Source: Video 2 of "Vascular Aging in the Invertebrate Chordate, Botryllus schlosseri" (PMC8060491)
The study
Botryllus is a colonial ascidian whose zooids share one blood supply through a transparent network of vessels lying outside their bodies, embedded in a clear tunic. The authors compare this network in young (4 months) and old (3 years) lab-reared wild-type colonies, using live imaging, staining, gene expression, drug treatment and regeneration tests.

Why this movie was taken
It is the old-colony example of the blood flow recordings; Video 1 is the young counterpart. It shows vessels of a living, untreated old colony. It is a single greyscale view; no fluorescent marker is mentioned for these recordings, so the contrast appears to be transmitted light. Inverted microscope, 20x objective. Recordings last 1 min; the methods give 8.55 frames per second, while the caption says one image per second. The frame count fits the methods better, but many frames are duplicates, so the true interval is unsure. No clock or scale bar; the analysis used 0.313 µm per pixel, but this file may be rescaled.

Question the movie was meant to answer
How does blood move through the vessels of an old colony, and how wide are those vessels?

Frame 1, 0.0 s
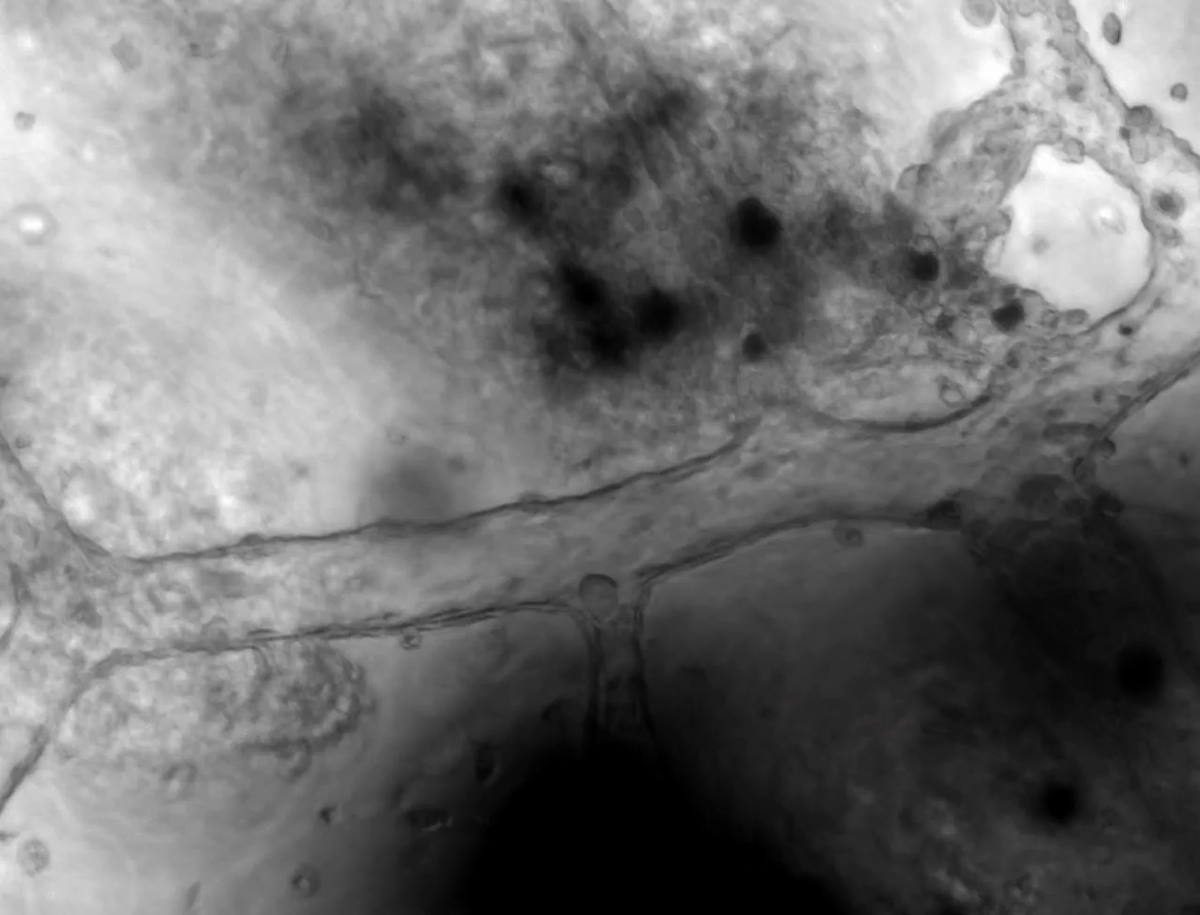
An old *Botryllus* colony moves its blood through a shared network of vessels in the clear tunic, outside the zooids. From other work, each vessel is a tube of single-layered epithelium, with its basal side and matrix facing the blood, and no endothelium or smooth muscle coat. The zooids' tubular hearts push the blood and periodically reverse direction, while contractile ampullae at the colony edge help. Hemocytes, including phagocytes, morula cells and pigment cells, ride in the plasma. The recording asks how steadily that blood moves after three years, and how wide the vessels are.

Here the main vessel is open and keeps a fairly even bore between two thin, continuous walls, joining wider junctions at both ends. At one junction, channels wrap around a bright island that is probably tunic. A much narrower branch leaves the trunk's lower wall, and a large round cell sits at its mouth, perhaps lodged or only passing. Hemocytes crowd the granular junction at one end, while dark, rounded cells cluster against the wall near the other, perhaps adhering. Mid-trunk, the plasma shows few distinct cells; faint streaks could mean fast passage, but one frame cannot establish flow or its direction. The dense dark masses are probably pigmented or thick tissue out of focus.

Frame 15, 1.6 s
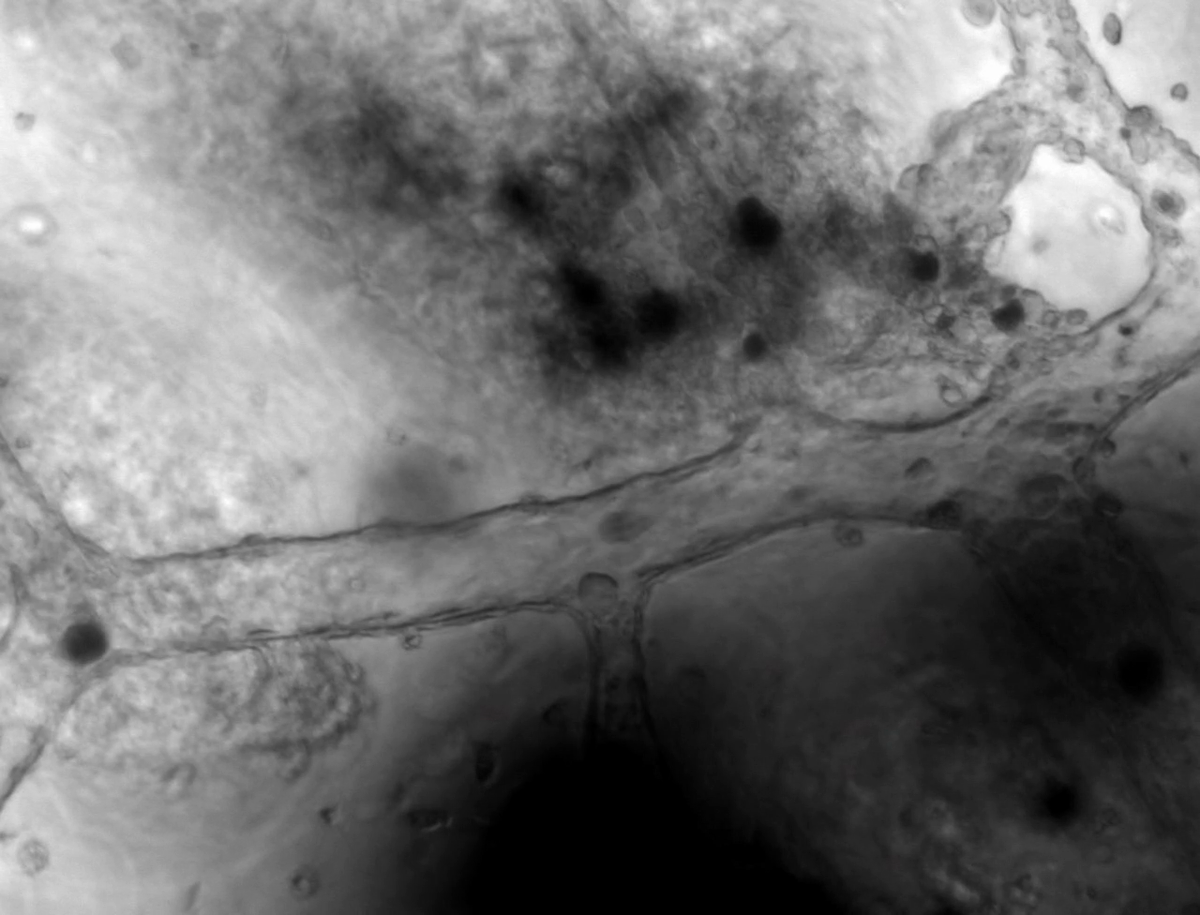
Blood is flowing through the main vessel, from the granular junction toward the junction around the bright island. One hemocyte rides midstream as far as the side-branch mouth, covering roughly four vessel widths, so the first frame's faint streak was probably this cell. Its progress is uneven: it slows about midway, then speeds up. A large, dense cell, probably a pigment cell or loaded phagocyte, enters the granular junction from a side channel. It almost stalls during the same lull, then rounds the wall corner toward the trunk. This shared slowing suggests pulses from the hearts or ampullae. The trunk shows no clear change in width, so local narrowing is unlikely to be driving the flow.

The round cell at the branch mouth and the dark cluster stay put despite the current, favouring lodging or adhesion. The junction's granules also stay still, so they are more likely wall or attached cells than the freely flowing hemocytes I suggested earlier.

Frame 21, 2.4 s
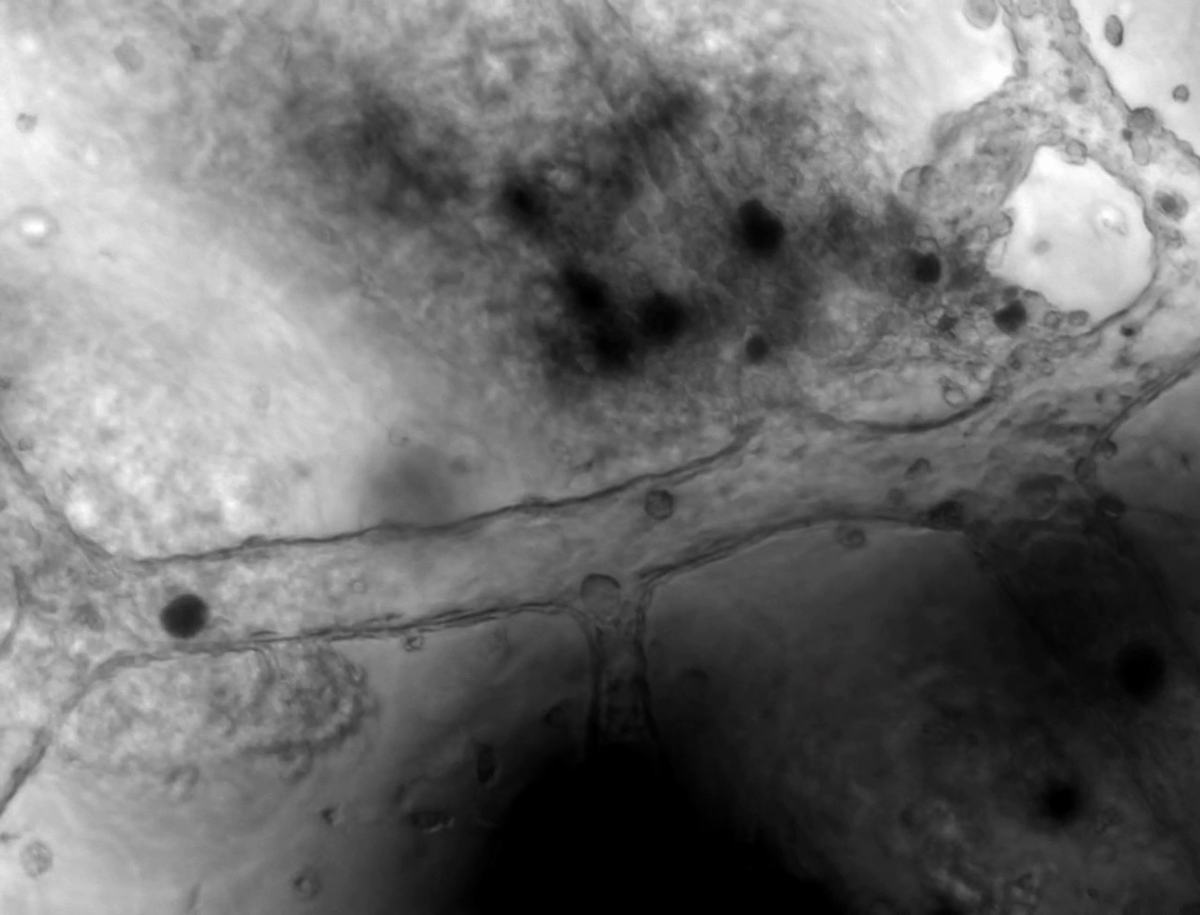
The blood makes one short forward surge and then almost stops, which strengthens the case for pulsed flow. The dense cell gathers speed as it leaves the granular junction, enters the trunk and advances about one vessel width before halting. Its blurring at mid-surge and sharp outline at rest fit a real peak in speed. The midstream hemocyte moves a little past the side-branch mouth and stops at about the same time or slightly earlier; it now looks round and crisp. Neither cell touches an obvious obstruction, and the dense cell fills only about half the lumen, so a pause in the driving pressure is more likely than jamming.

That pause is probably the gap between heart or ampullar contractions, or opposing pressures balancing. It could precede a flow reversal, but any backward drift here is too small to show one. The trunk keeps its bore through surge and pause, so its wall does not visibly pump. The round cell at the branch mouth stays lodged.

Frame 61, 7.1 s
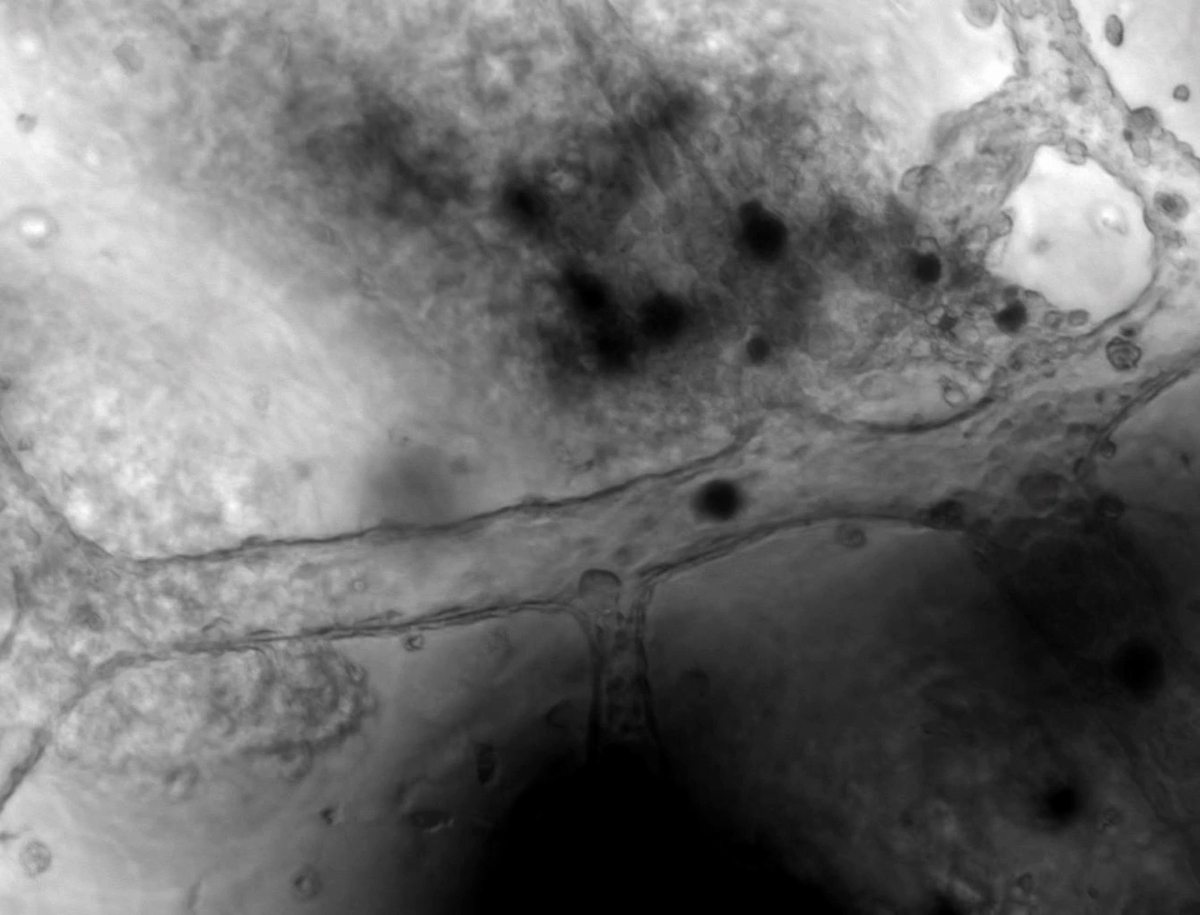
The blood resumes flowing in the same direction, so the pause was a gap between pushes rather than the start of the flow reversal I had considered. The dense cell and the midstream hemocyte both wait until about 3.2 s, then set off together, as expected if shared pressure drives them rather than their own crawling. The dense cell gains speed until about 5.5 s, slows sharply near the side branch, then surges again, covering about six vessel widths in all. Heart beats, perhaps modified by the ampullae, probably set this rhythm. The trunk has narrowed by only 2–3%, too little to drive such flow.

The lodged cell does not plug the side branch. A small hemocyte appears between it and the island-side lip at about 5.4 s and is carried out into the trunk by 7.0 s, while another rises along the branch behind it. The branch is therefore adding blood to the trunk, and that inflow may also deflect or slow the dense cell as it passes.

By 6.2 s a lumpy cell, perhaps a morula cell or small clump, has appeared in the channel beside the island. It barely moves during the next surge, so it may be snagged or in a slow current.

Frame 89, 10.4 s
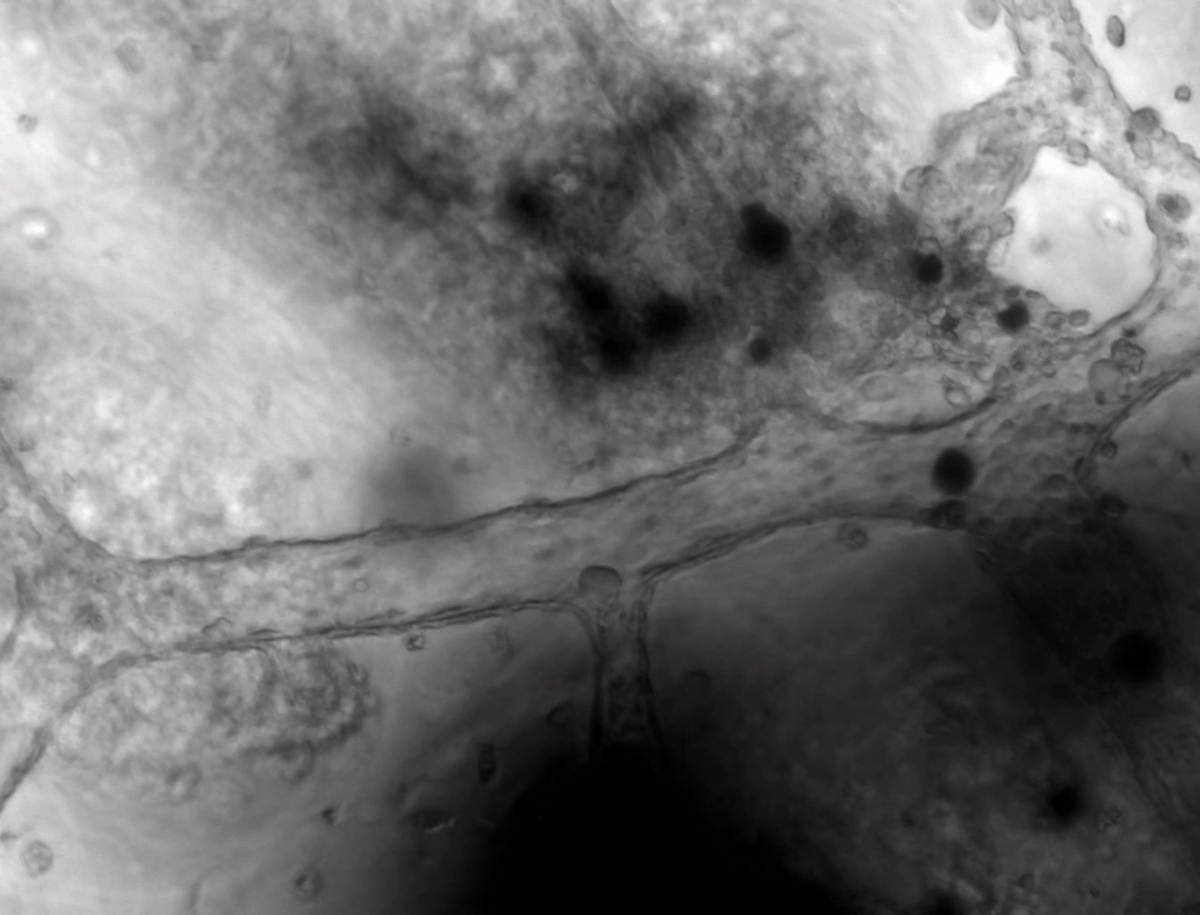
The current push fades first on the granular side of the side branch, then ends in a slight backward slip along the whole trunk, the first real backflow seen here. Hemocytes between the granular junction and the branch stop at about 8.0 s, yet the dense cell beyond the branch advances about one more vessel width, reaching the dark wall cluster by 9.8 s. Blood entering from the branch probably feeds that extra advance. Cells on both sides of the branch then slip back together from about 10.0 s, the dense cell by about a third of its diameter, while the tissue stays still. Shared motion rules out a collision with the wall cluster as the cause. It could be elastic recoil of vessels or ampullae, or opposing pressure building toward a reversal.

Meanwhile a large hemocyte, possibly the earlier midstream one, crosses the junction into the channel beside the island. It stops by about 9.3 s against or near the lumpy cell, which hardly moves, so that channel may be partly obstructed by lodged cells.

The trunk is now about 5% narrower than at the start, both walls having moved inward. The branch-mouth cell stays lodged.

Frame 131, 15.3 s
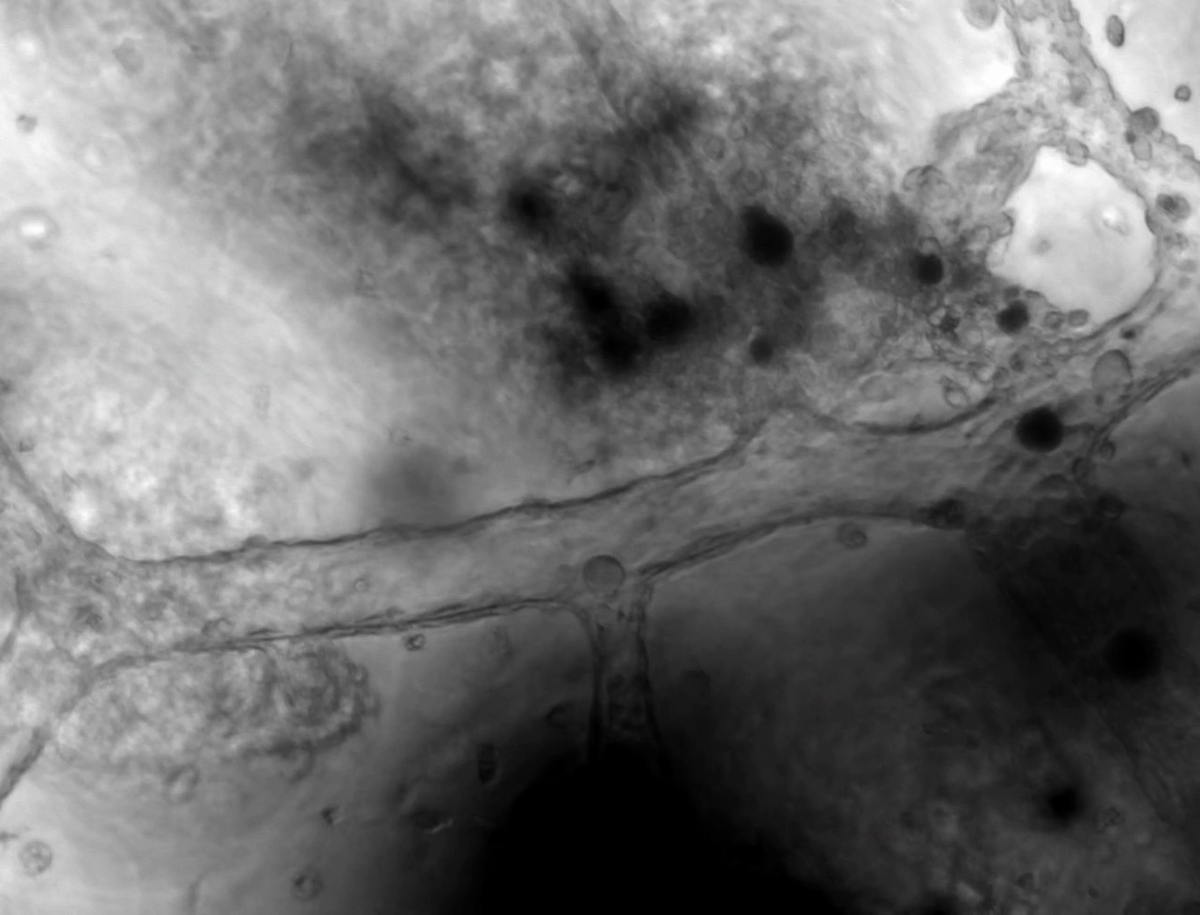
The flow now splits at the side branch. Hemocytes on the granular side of the branch turn back and ride several vessel widths to the granular junction by 14–16 s, so the backward slip did begin a sustained reversal in that half of the trunk. Beyond the branch, the dense cell advances until about 12.0 s, retreats about a third of its diameter by 13.6 s, then accelerates toward the channel beside the island, for a net gain of roughly one vessel width; small hemocytes behind it move the same way. Blood leaving in both directions needs a source between them. The branch is the likely one: a hemocyte travels up it and squeezes out between the lodged cell and the granular-side lip at 13.5–15 s. Both trunk walls also keep closing in, to about 6% below the starting width, but that displaces too little blood to explain these speeds.

The push toward the island also frees the lumpy cell, which shifts at 14.5 s and is gone by 15.3 s, so its obstruction was temporary. The large smooth hemocyte stays behind and elongates along the channel, as if tethered and stretched by shear.

At the branch mouth, the lodged cell rounds up and protrudes farther into the trunk, as expected if outflow from the branch pushes it. It is deformable and may be loosening.

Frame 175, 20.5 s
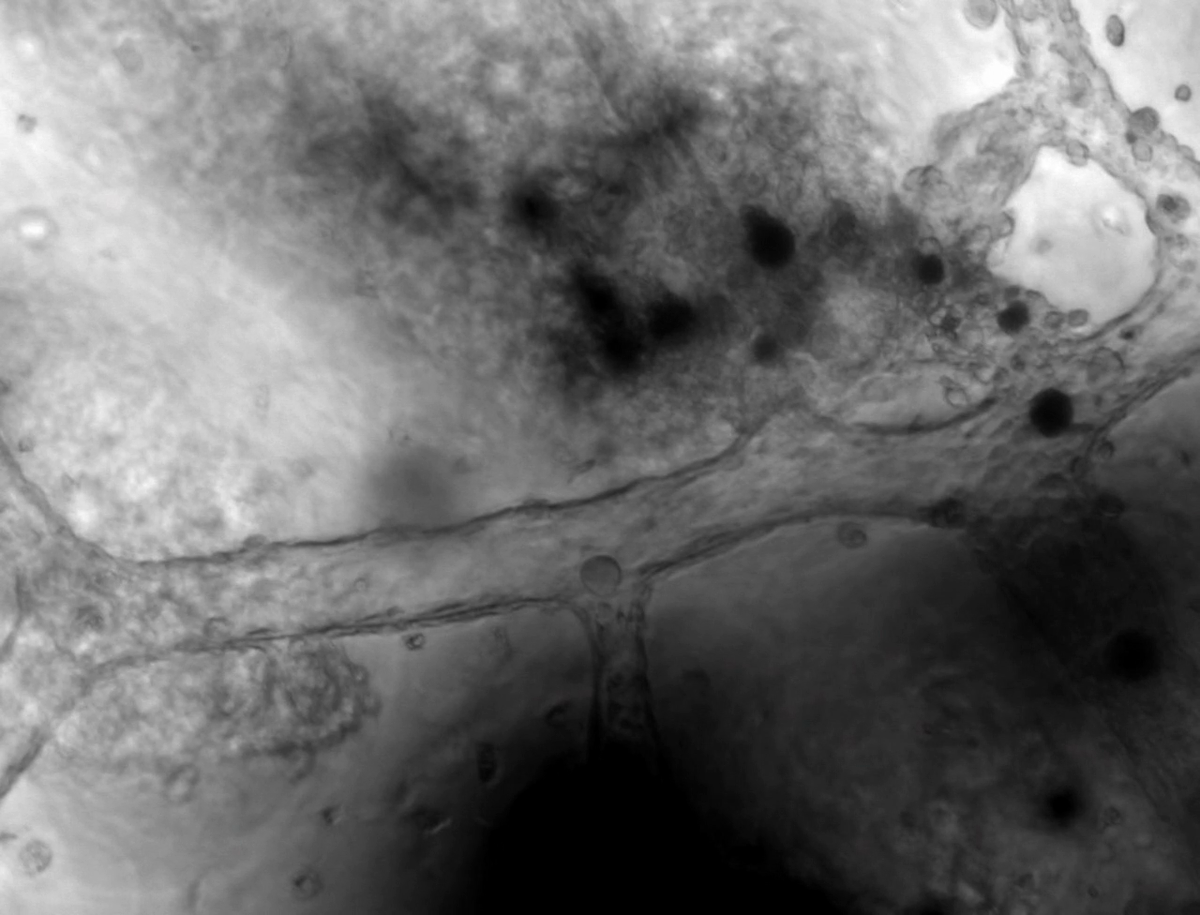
The blood keeps moving in opposite ways on the two sides of the branch: it drifts back to the granular junction on one side and almost stops near the island on the other. The hemocyte that squeezed out of the branch is carried about three vessel widths toward the granular junction, fastest after about 16.5 s. A second small hemocyte appears at the island-side lip of the branch by about 19 s, so the branch is probably still supplying the trunk.

Near the island, the dense cell moves only about 0.4 of its own diameter toward the island channel, mostly before 16.1 s, and barely shifts from about 17.1 s onward. Pressures there are probably near balance, although the cell may also be held up at the crowded channel entrance, since no free tracer passes it.

Beside it, the large smooth hemocyte becomes rounder by 17.1 s, as expected if shear had been stretching it. It then flattens and fades but stays in place, so it may be spreading on the vessel wall, though tilting or leaving focus would look similar.

The branch-mouth cell stays lodged, bulging into the trunk. The trunk is now about 8% narrower than at the start; such slow closing adds only slightly to the outflow.

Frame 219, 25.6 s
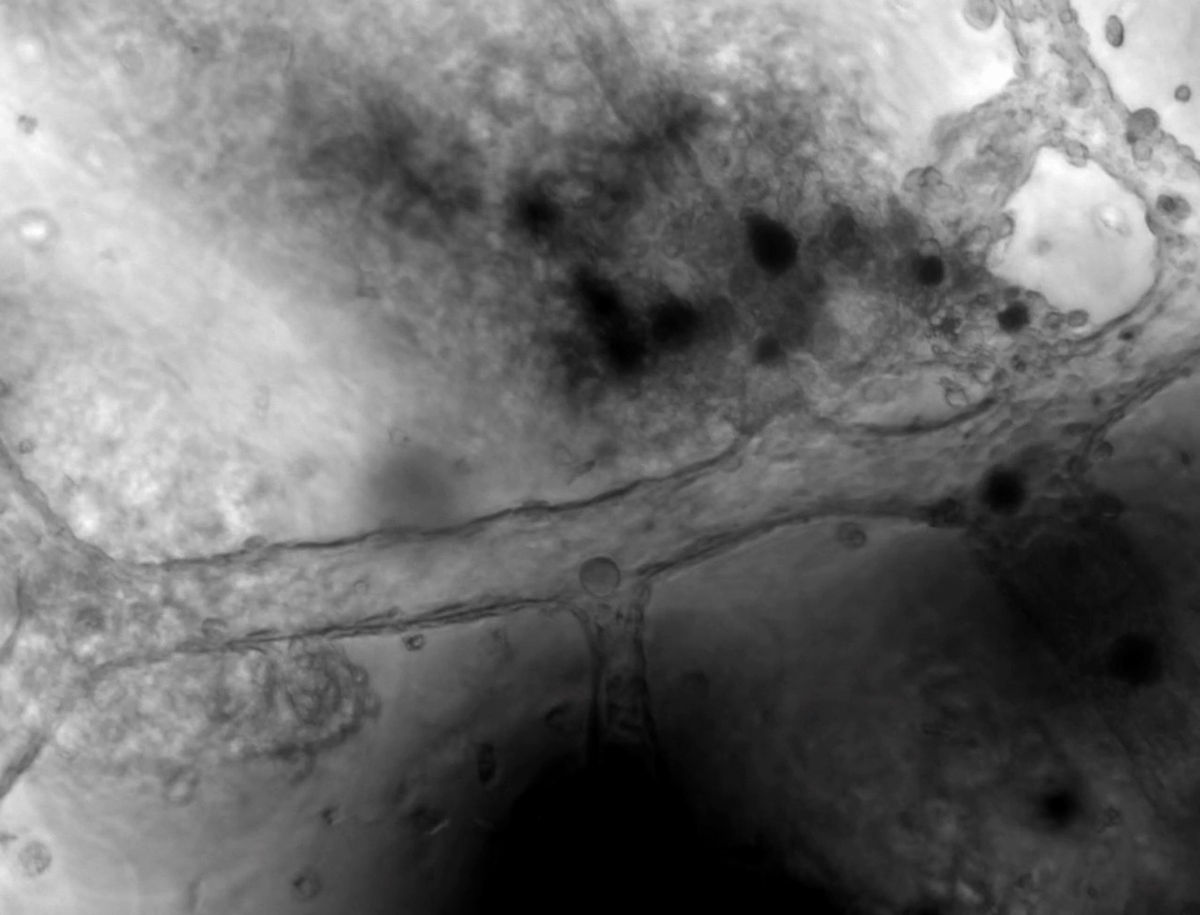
The reversal spreads past the branch, so blood in the whole trunk now runs from the island junction toward the granular junction. The hemocyte waiting at the branch lip leaves first, reaching the granular junction by about 23.3 s. Near the island the standstill then breaks: the dense cell barely moves until about 22.2 s, eases backward by 23.1 s, and keeps retreating toward the wall cluster, covering about two of its own diameters. A small hemocyte ahead of it leaves the island junction at about 24 s and is in the trunk, approaching the branch, by 25.6 s. The large smooth hemocyte leaves the island channel too and trails behind, becoming faint by 25.6 s. Cells moving together point to shared backflow, and show that none was firmly held: the smooth cell had not spread stably on the wall, as I had suggested.

From other work, tunicate hearts reverse their beat, typically after minutes of pumping one way (PMC5160921), so a heart reversal is possible. Competing pushes from other zooids, or contracting ampullae, could do the same.

The trunk has stopped narrowing, at about 8–9% below its starting width. The branch-mouth cell stays lodged.

